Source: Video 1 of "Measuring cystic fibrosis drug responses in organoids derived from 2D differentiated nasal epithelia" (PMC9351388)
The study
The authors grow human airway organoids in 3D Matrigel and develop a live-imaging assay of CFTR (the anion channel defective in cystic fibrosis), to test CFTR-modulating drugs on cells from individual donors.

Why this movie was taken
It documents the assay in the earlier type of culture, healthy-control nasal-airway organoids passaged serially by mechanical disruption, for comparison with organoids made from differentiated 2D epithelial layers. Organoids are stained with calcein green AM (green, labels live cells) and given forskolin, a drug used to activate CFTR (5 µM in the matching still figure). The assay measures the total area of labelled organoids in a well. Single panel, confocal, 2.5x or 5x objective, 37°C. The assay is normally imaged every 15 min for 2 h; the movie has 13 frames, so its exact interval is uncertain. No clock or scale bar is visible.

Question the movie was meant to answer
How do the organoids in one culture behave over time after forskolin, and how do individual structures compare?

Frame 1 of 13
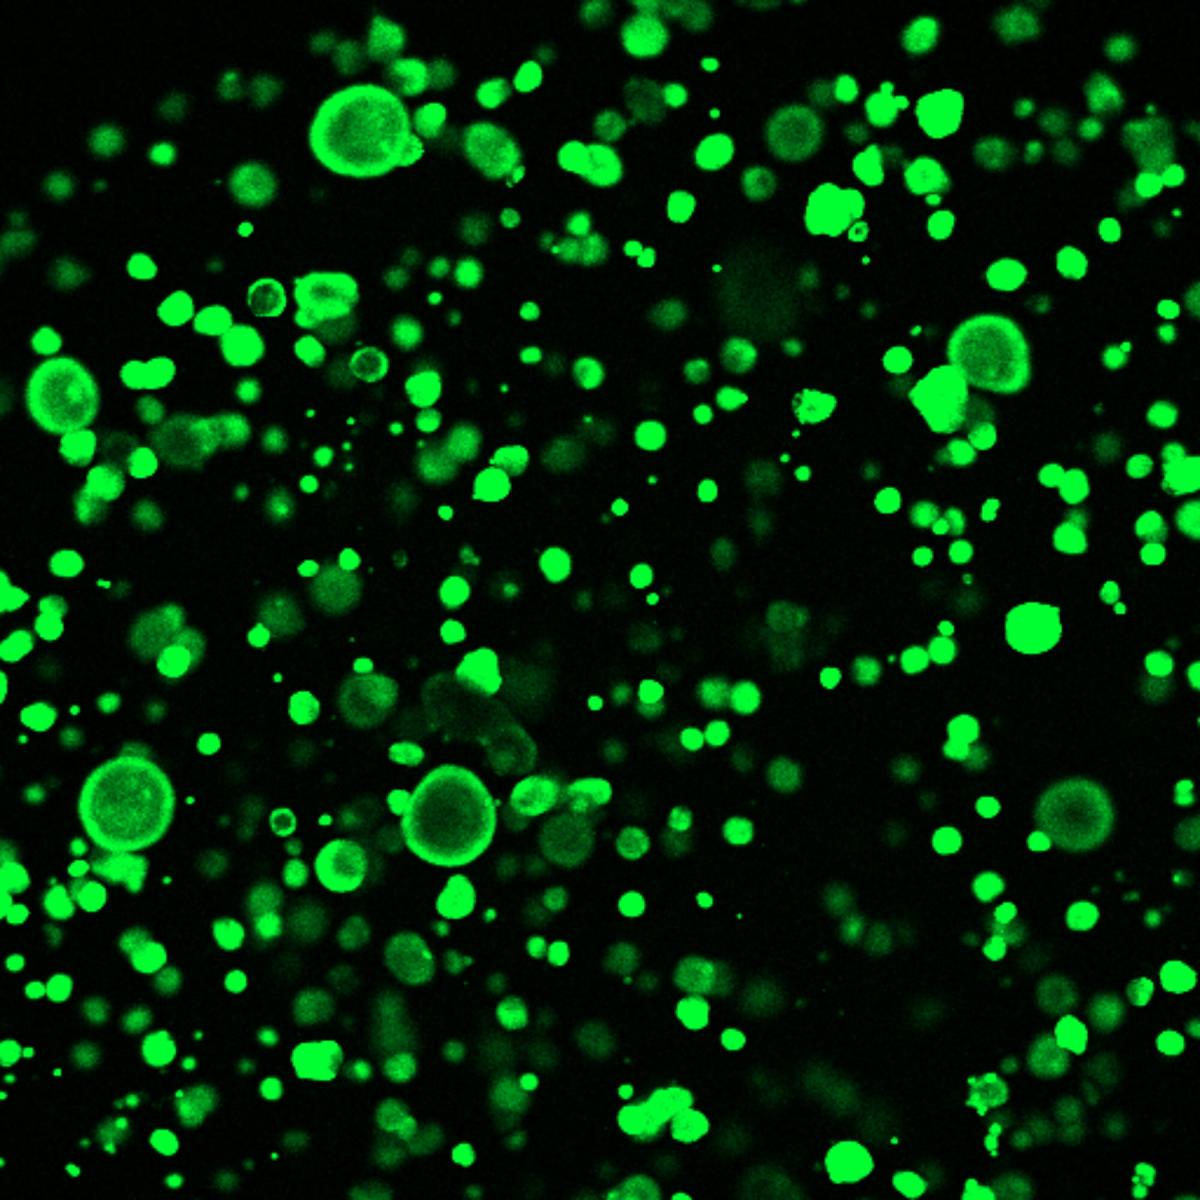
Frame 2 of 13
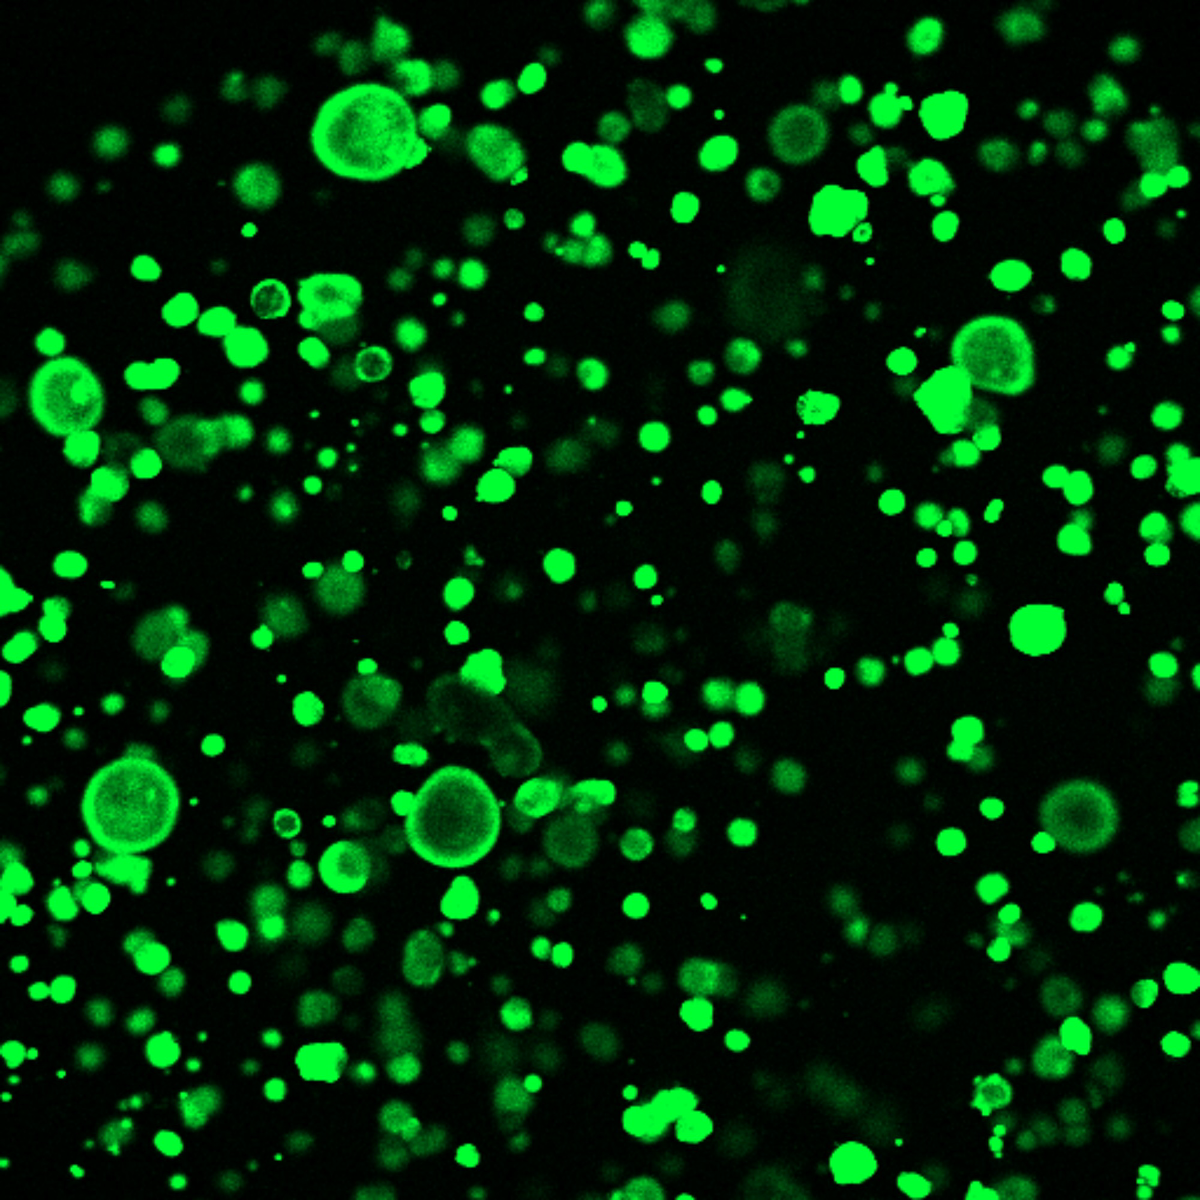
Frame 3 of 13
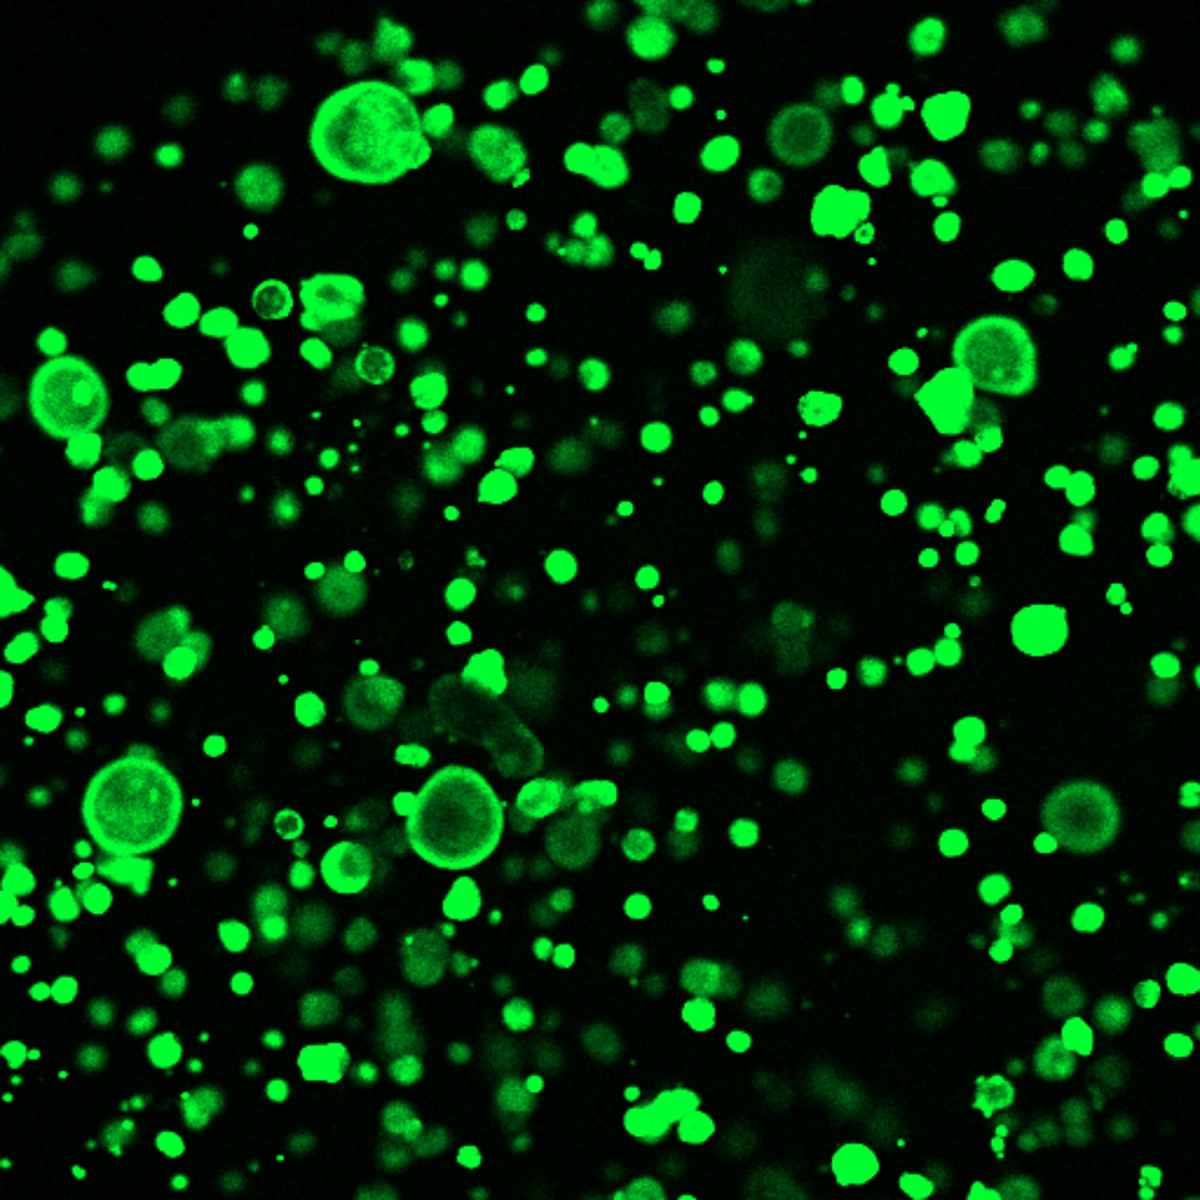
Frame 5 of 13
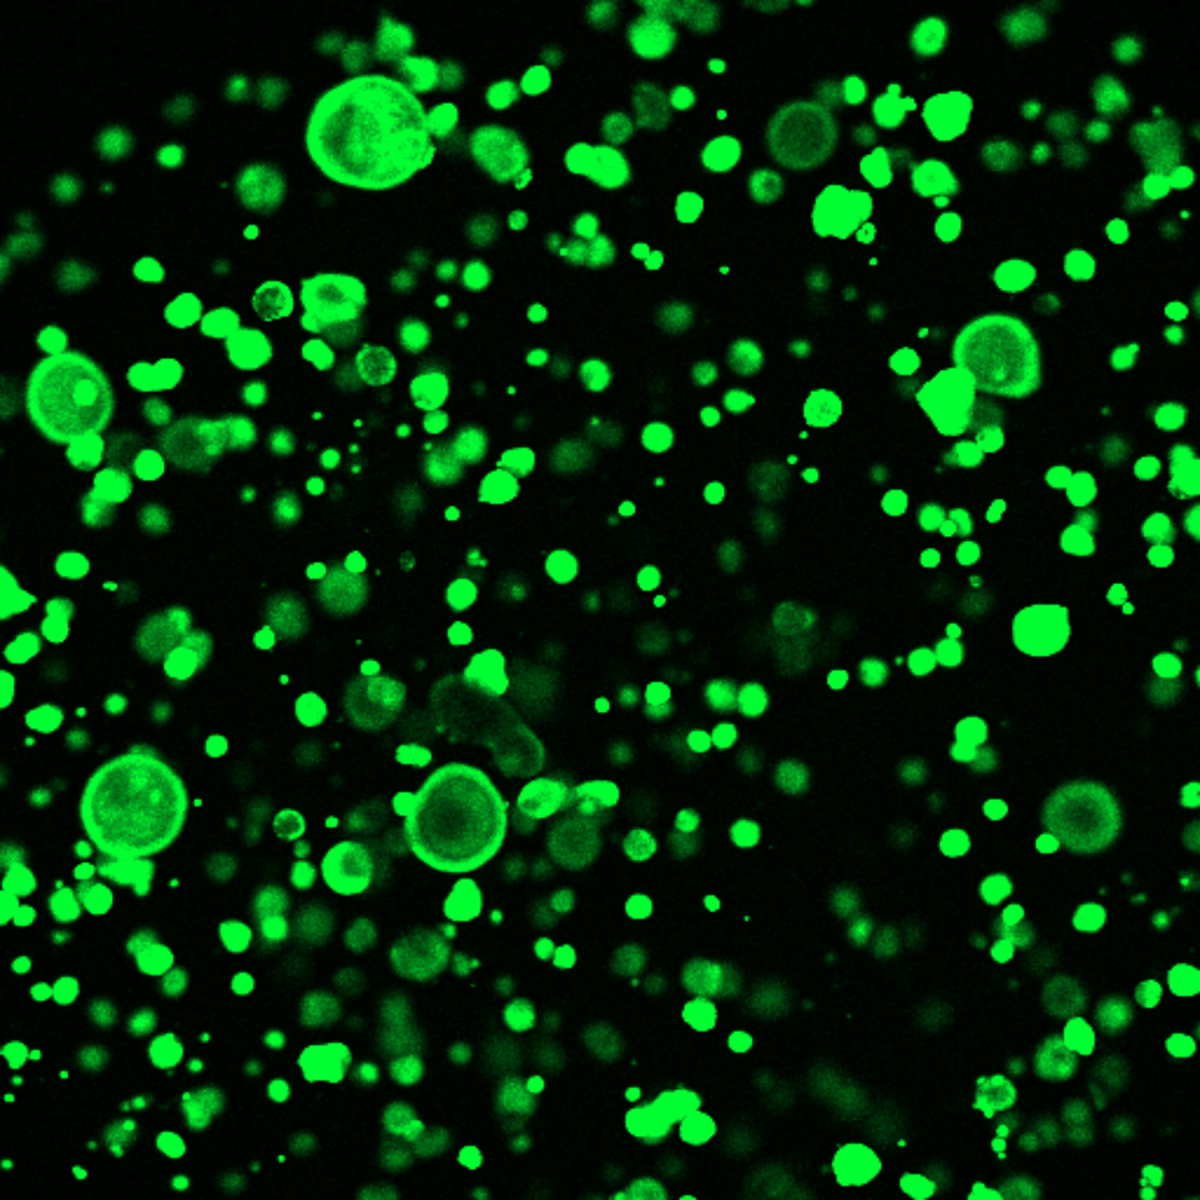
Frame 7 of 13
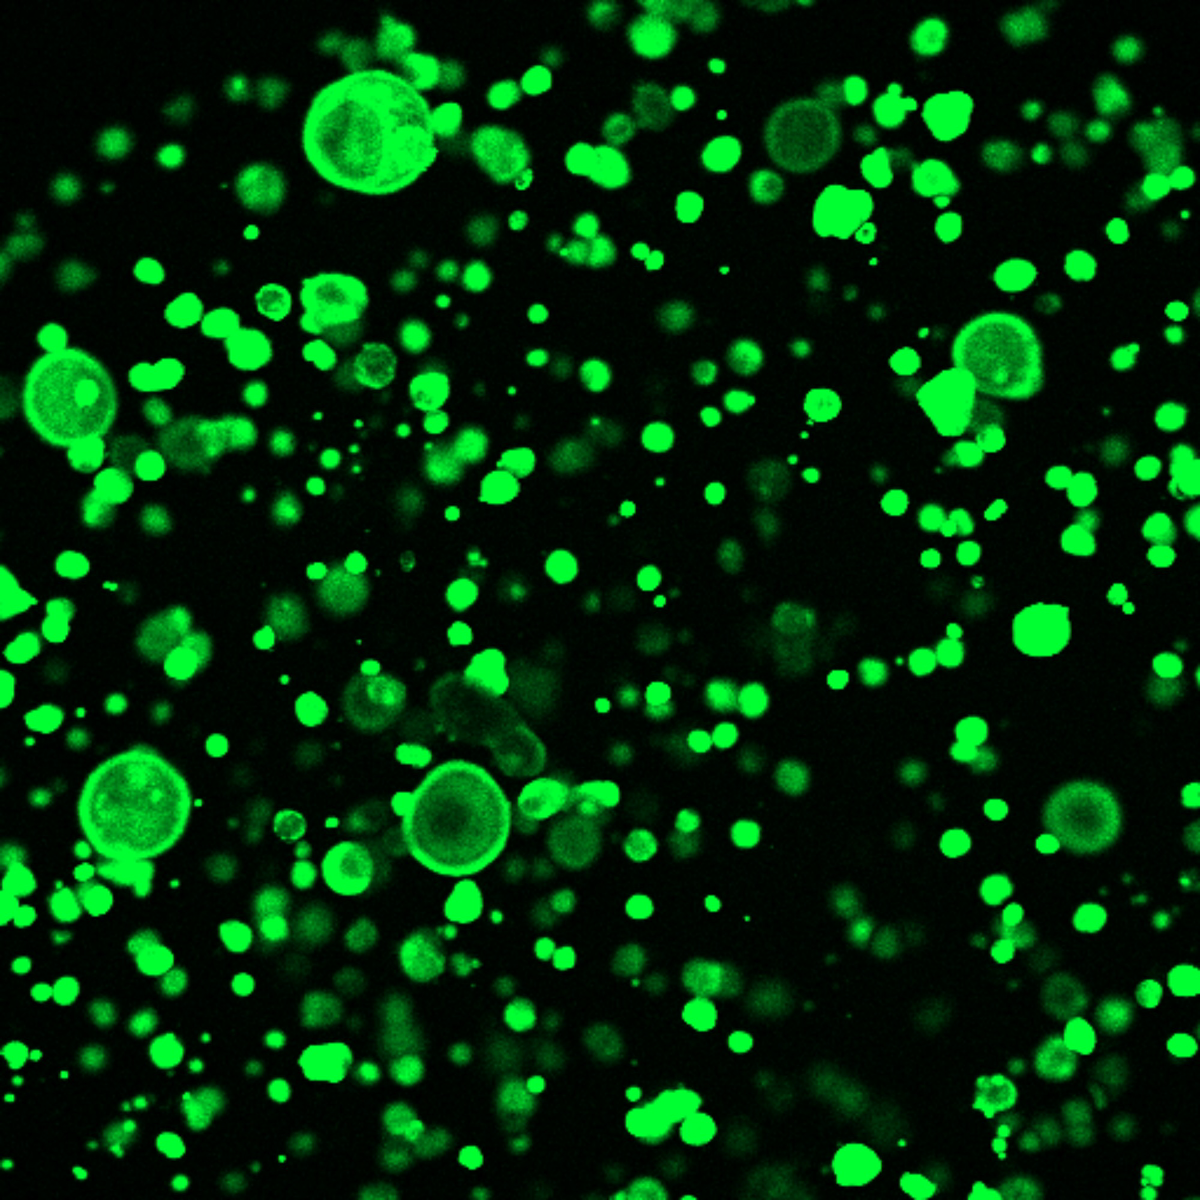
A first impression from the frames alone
One organoid keeps turning in the gel while its neighbours hold still. Seen: the oval changes between upright, sideways, broad and nearly round faces throughout the movie, without lasting enlargement, while nearby clusters keep their positions. Established: airway organoids can form with ciliated apical surfaces facing outward, and some epithelial spheroids rotate by collective crawling. Inference: outward cilia or crawling cells turn this organoid. If its apical side faces out, CFTR secretion would leave it instead of filling a lumen, so rotation could mark a structure that the area assay wrongly scores as a non-responder.

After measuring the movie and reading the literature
One airway organoid tumbles while its neighbours stay still
In a dish of human airway organoids given a CFTR-activating drug, one egg-shaped organoid out of 227 measured objects keeps changing the face it shows while staying in place; outward-facing beating cilia are the likeliest cause but were not seen, and such spinning is already described for nasal spheroids.

The cause of this motion is untested: no cilia, polarity or CFTR is visible, and no inhibitor, fast movie or z-stack exists. What is seen is one organoid in one movie.

Below the central cyst an oval organoid shows a new face in nearly every frame. Ranked without choosing it, it changed most of 227 objects, about twelve times the field median, and it alone had a frame-to-frame correlation below 0.7 (0.46). Its pose is lost within one interval, while its five nearest neighbours keep correlations of 0.95-0.99 and move about 1 px or less. Drift, focus and decoding faults would have touched those neighbours too.

Several checks narrow the claim. Only 131 of the 227 objects have unsaturated cores, so a turning bright ball could go unnoticed. Only two of twelve axis steps are large at every threshold, one above 80 degrees and one above 50. No in-plane rotation fits successive frames well. The safe description is tumbling in place, probably in three dimensions, with unknown rate and sense. Lack of swelling is not established: area changed by 16% ± 32%, and the minor axis drifted up.

The likeliest driver is outward cilia in a liquid pocket (about 65%, inferred). The largest step implies several µm per minute at any interval up to 15 min, faster than I would expect of crawling cells, though that rests on general knowledge and an assumed interval. Healthy nasal spheroids with outward cilia spin (PMC5364668), and the same group reports that beating cilia keep Matrigel from setting and give inside-out organoids (PMC10511861). A loose organoid moved passively is the main rival; crawling and deformation are less likely but open.

None of eight locations inspected in the ALI-derived movie tumbles, and in the close-up movie the motion lies in the lumen. Neither is a matched control, and there is no second passaged-culture movie.

In the source paper, Fig S1C contains this field with the oval unmarked; Figs 1 and S2 concern the other culture. I found no mention of turning. In the review history the authors already say that apical-out organoids occur, fail to swell and may shrink. A 2022 paper on rotating apical-out airway organoids could not be opened. What remains new is one unstained example of a known behaviour inside a gel swelling assay. Its value is as a prompt to stain such an organoid, not as evidence that the assay miscounts.

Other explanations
(a) Loose organoid moved passively in a liquid pocket (convection, stage motion, settling): about 18%. For: needs no cilia; target centroid scatters 3.6 px. Against: 5 of 5 nearest neighbours hold still, so flow must be confined to one pocket and last all movie. (b) Collective crawling of surface cells: about 10%. For: solid basal colonies are present (Fig S1B). Against: speed argument, which rests on one robust step and an assumed interval. I withdraw my earlier point that other solid colonies do not turn: 96 of 227 cores are mostly saturated, so their turning could be invisible. (c) Fixed organoid that deforms or drifts through focus: about 6%. For: no clean rigid rotation fits, and most axis steps are threshold-sensitive. Against: neighbours show no focus change; whole interior pattern is lost each interval. (d) Acquisition artefact: about 1%; neighbours in the same frames are stable.

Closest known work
Nearest opened: PMC5364668, healthy nasal explant spheroids with cilia outside, some of which spin around their own axis through ciliary movement. Same tissue and kind of motion; differs in free medium, no gel, no forskolin assay, cilia seen. What is left as new is only one unstained example in a passaged, gel-embedded swelling assay. PMC10511861 (opened): same group; beating cilia prevent Matrigel setting and give inside-out organoids; no turning in passages read. PMC9356180, Wijesekara 2022, 'Engineering rotating apical-out airway organoid for assessing respiratory cilia motility': tried, not available; citation confirmed in PMC13507971 (opened) and PMC10762242 (opened, a check, no rotation result found). PMC10220522 (opened): apical-out airway organoids, no match for rotation. PMC10296877 (opened): no relevant rotation. PMC6376275 (presumed from memory to be Sachs 2019): tried, not available.

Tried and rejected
Rotation rate or direction: aliased. Field drift or focus change: rejected by neighbours. Axis-angle trace as proof of steady rotation: rejected, only 2 of 12 steps survive all thresholds. A neighbour-jitter measurement of a third nearby object was unstable (3.3 px, 19 degrees), as it sits by the swelling cyst and its clump; replaced by the systematic neighbour count. Three objects by the cyst at 102-124 px move 1.8-2.7 px and lose correlation slowly (lag-1 0.94-0.95, lag-5 0.11-0.31), gradual change consistent with displacement by the swelling cyst. More tumblers: the ring at x274, y302 drops in size abruptly at frame 6; the ring at x370, y368 is uncertain. Saturated balls as negative controls: withdrawn. Fig S1C as a clock: too small. Crawling speeds: searches gave nothing usable.

